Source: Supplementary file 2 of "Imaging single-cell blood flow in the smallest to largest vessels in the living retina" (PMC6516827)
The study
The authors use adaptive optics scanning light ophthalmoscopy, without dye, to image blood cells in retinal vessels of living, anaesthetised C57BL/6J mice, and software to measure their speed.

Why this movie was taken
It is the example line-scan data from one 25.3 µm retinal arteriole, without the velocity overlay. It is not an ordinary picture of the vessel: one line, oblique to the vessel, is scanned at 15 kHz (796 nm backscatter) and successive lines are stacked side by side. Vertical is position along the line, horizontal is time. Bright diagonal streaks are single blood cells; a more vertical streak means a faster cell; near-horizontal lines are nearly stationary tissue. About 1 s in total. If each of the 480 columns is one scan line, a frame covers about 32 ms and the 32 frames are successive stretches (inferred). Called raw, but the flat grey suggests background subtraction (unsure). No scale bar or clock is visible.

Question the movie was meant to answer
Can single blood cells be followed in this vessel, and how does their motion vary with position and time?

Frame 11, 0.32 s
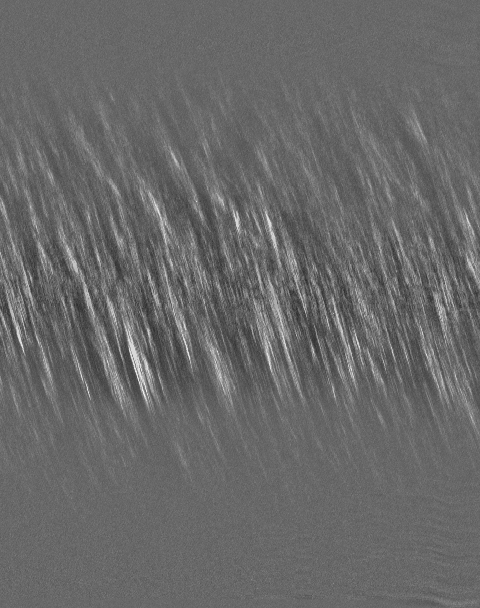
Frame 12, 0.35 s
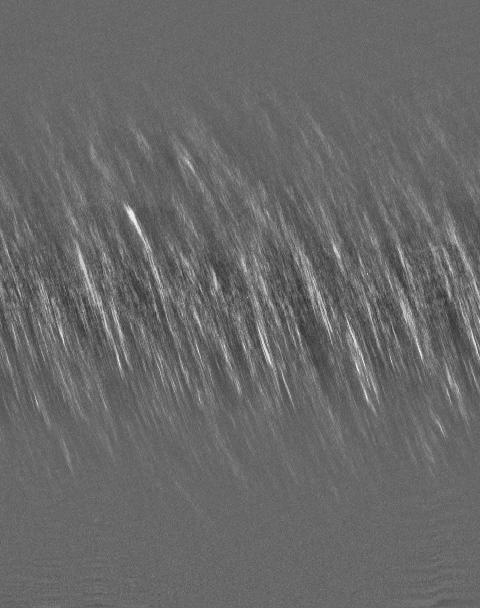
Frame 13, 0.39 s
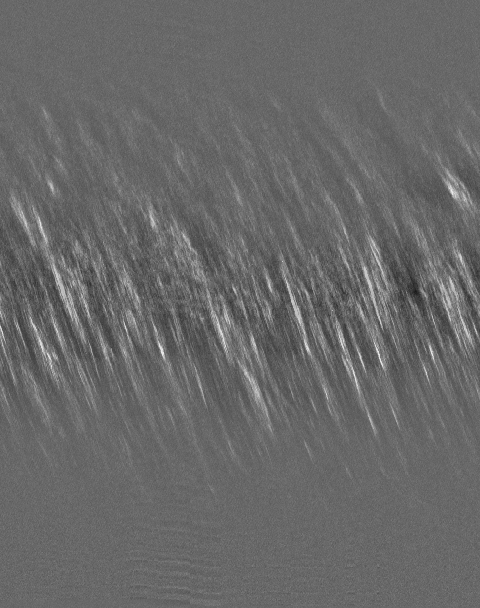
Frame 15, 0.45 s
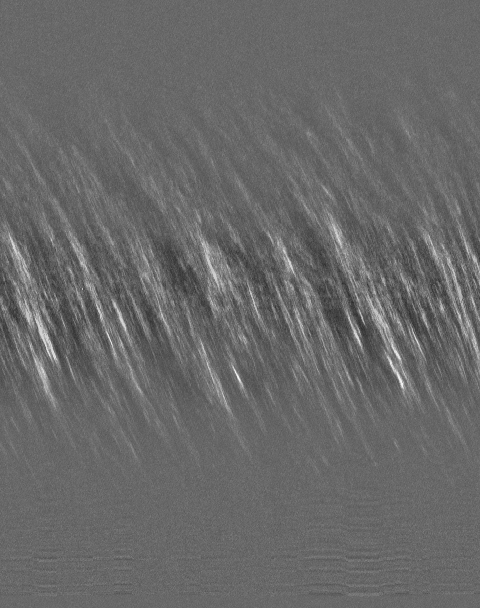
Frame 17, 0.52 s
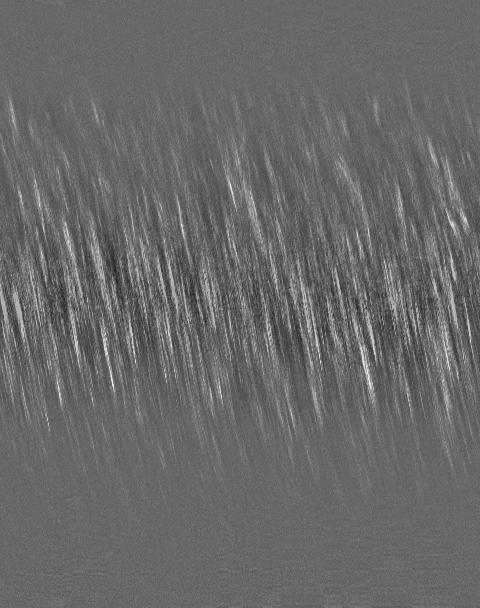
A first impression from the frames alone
Rare, isolated, slow bodies occupy an otherwise almost empty marginal layer, most clearly on one side. Seen: late at 0.23 s, early at 0.29 s, at 0.68 s and at 0.74 s, single broad or long traces pass where ordinary cell traces have mostly faded out, at roughly a third to a half of axial speed. The opposite margin shows similar bodies less distinctly. Established: red cells tend to leave a thin layer poor in cells at the wall, and white cells and platelets can be pushed into it. Inference: these may be a separate marginated population, or stray red cells made conspicuous by an empty background. The one-sided bias could come from focus, line geometry or an upstream branch. They are too fast for rolling leukocytes.

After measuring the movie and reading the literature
Rare slow cells beside one arteriole wall
In one mouse retinal arteriole, about three bright cells per second (30 in 10 s) pass along a nearly empty edge of the stream at roughly half the central speed; the paper already labels such traces as slower cells near the wall, and what kind of cell they are is untested.

What these bodies are, and why they favour one side, cannot be settled here: labelled cells, a second focus or line angle, and a second vessel are the deciding tests, and none exists in these files.

What is seen is sound. Blood in this arteriole runs as a crowded core with a cell-poor edge. All 4 named traces lie in the lower edge, moving at 5.9-8.0 mm/s, 0.33-0.59 of axial speed; two more appear near 0.55 and 0.58 s. The authors' software also fits the named four as slow.

The movie opens a 10-s record, which I rebuilt from Video 2 after removing a replay. At one row near the lower edge there are about 156 detections, of which 30 are bright; the first second contains exactly the reader's four. The 30 run at a median 0.48 of axial speed, range 0.35-0.85, so not every one is slow. This is recurrence in one vessel, not replication.

Are they a separate population? Mostly this is not required. Their breadth is largely slowness: duration times speed is 4.6 um, equal to faint neighbours and no longer than ordinary bright cells (5.5-6.8 um), although smoothing biases that comparison. Median speed falls steadily towards the wall, and brightness shows no obvious gap.

Several measurements go against the simple account. Bright bodies are slower than faint traces at the same row (0.51 against 0.62), and trace reach explains only part of it. Their traces are 19-20 um long along the line, against 9 um for bright top traces. The opposite margin does not share the slowness: there bright events run at 0.79 and faint ones at 0.72. That also counts against a general marginated class. And 23 of 30 bright bodies fall in the first 5 s, a pattern noticed afterwards.

The side bias is measurable: very bright events number 3.5 per second below and 0.7 above at similar detection rates. But the contrast profile is itself lopsided, so focus or line geometry could produce it.

The core finding is in the source paper. Figure 4B arrows two such traces at the same margin of the same recording as slower cells near the vessel wall, and Figure 6 attributes a 1.8 um gap to the cell-free zone. Beyond it, only the count, the side contrast and the bright-faint speed difference remain, all from one vessel. Leukocyte and stiff-cell margination are described elsewhere.

Verdict: confirmed and ordinary, already pointed out by the authors. Stray red cells are likeliest (about 60%); leukocytes (about 25%) are not excluded.

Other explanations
1. Marginated leukocytes, about 25%. For: slow, bright, long along the line; rate plausible: paper flow 0.40 uL/min times an assumed 2,000-10,000 leukocytes/uL (general knowledge) is about 13-67/s for the whole vessel, so 3/s in one focal margin is possible (inference); simulated leukocytes marginate at arteriole shear. Against: 4.6 um along flow, no separate brightness class seen, no label.
2. Stiffer red cells, or cells delivered along one wall by an upstream branch, about 10%. Hardened red cells do marginate in arterioles. No upstream data here.
3. Platelets, about 5%. Against: far more numerous than leukocytes (general knowledge), and these traces seem too few, long and bright.
4. Artefact (duplicate frames, tissue lines, eye motion), under 1%. Against: columns stay correlated across frame joins, tissue lines are near horizontal, authors' fit follows the bodies.
Side bias, separately: the contrast profile is itself lopsided, steep below and gradual above, so focus or line geometry could suffice (inference); a real cell asymmetry cannot be separated from this with one line and one focus. The bright bodies' early clustering could be chance, since chosen afterwards, or slow focus drift.

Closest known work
Nearest: PMC6516827 (source, opened): same slow wall cells, same vessel, same margin (Figure 4B). Left over: a count (30 bright in 10 s), the bottom-top contrast, and bright-slower-than-faint at one margin.
PMC4465795 (opened, passages): labelled red cells in rat retinal arterioles by parallel and diagonal line scans, slowest at vessel edges; isolated margin bodies or side bias not mentioned in passages read.
PMC4208634 (opened, passages): simulated leukocytes marginate at arteriole shear in 10-22 um channels and are passed by red cells; not in vivo.
PMC5712576 (opened, passages): hardened red cells marginate in 47-93 um arterioles, with bifurcation effects; larger vessels, artificially hardened cells.
PMC7556865 (opened, passages): same imaging approach, label-confirmed leukocytes rolling along venules in inflamed retina; different vessel and condition.
PMC5681636 (search opening only, not opened): stiffened red cells marginating by vessel geometry.

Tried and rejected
Larger size along flow: not supported, with the caveat that smoothing inflates lengths of faster cells. Separate brightness class: none obvious, no formal test. Pure geometry, faint traces being edges of faster inner cells: only partly sufficient. Gross focus or registration drift after 5 s: not seen; small drift not excluded. First Video 2 stitch contained a replay, found and removed. Rows 20-45 in a check are contaminated by tissue or on-screen text; events above 45 grey levels were excluded from bright groups in checks. The rates above 8 and 12 in a check did not exclude them, but the largest value at row 248 was 23.7. Upper/lower half speeds in a check are affected by neighbouring streaks and not used for curvature. Isolation was judged by eye and from detection rates, not by a gap statistic. Absolute speeds rest on the Video 2 scale bar (35 px = 20 um) and omit the small angle correction.

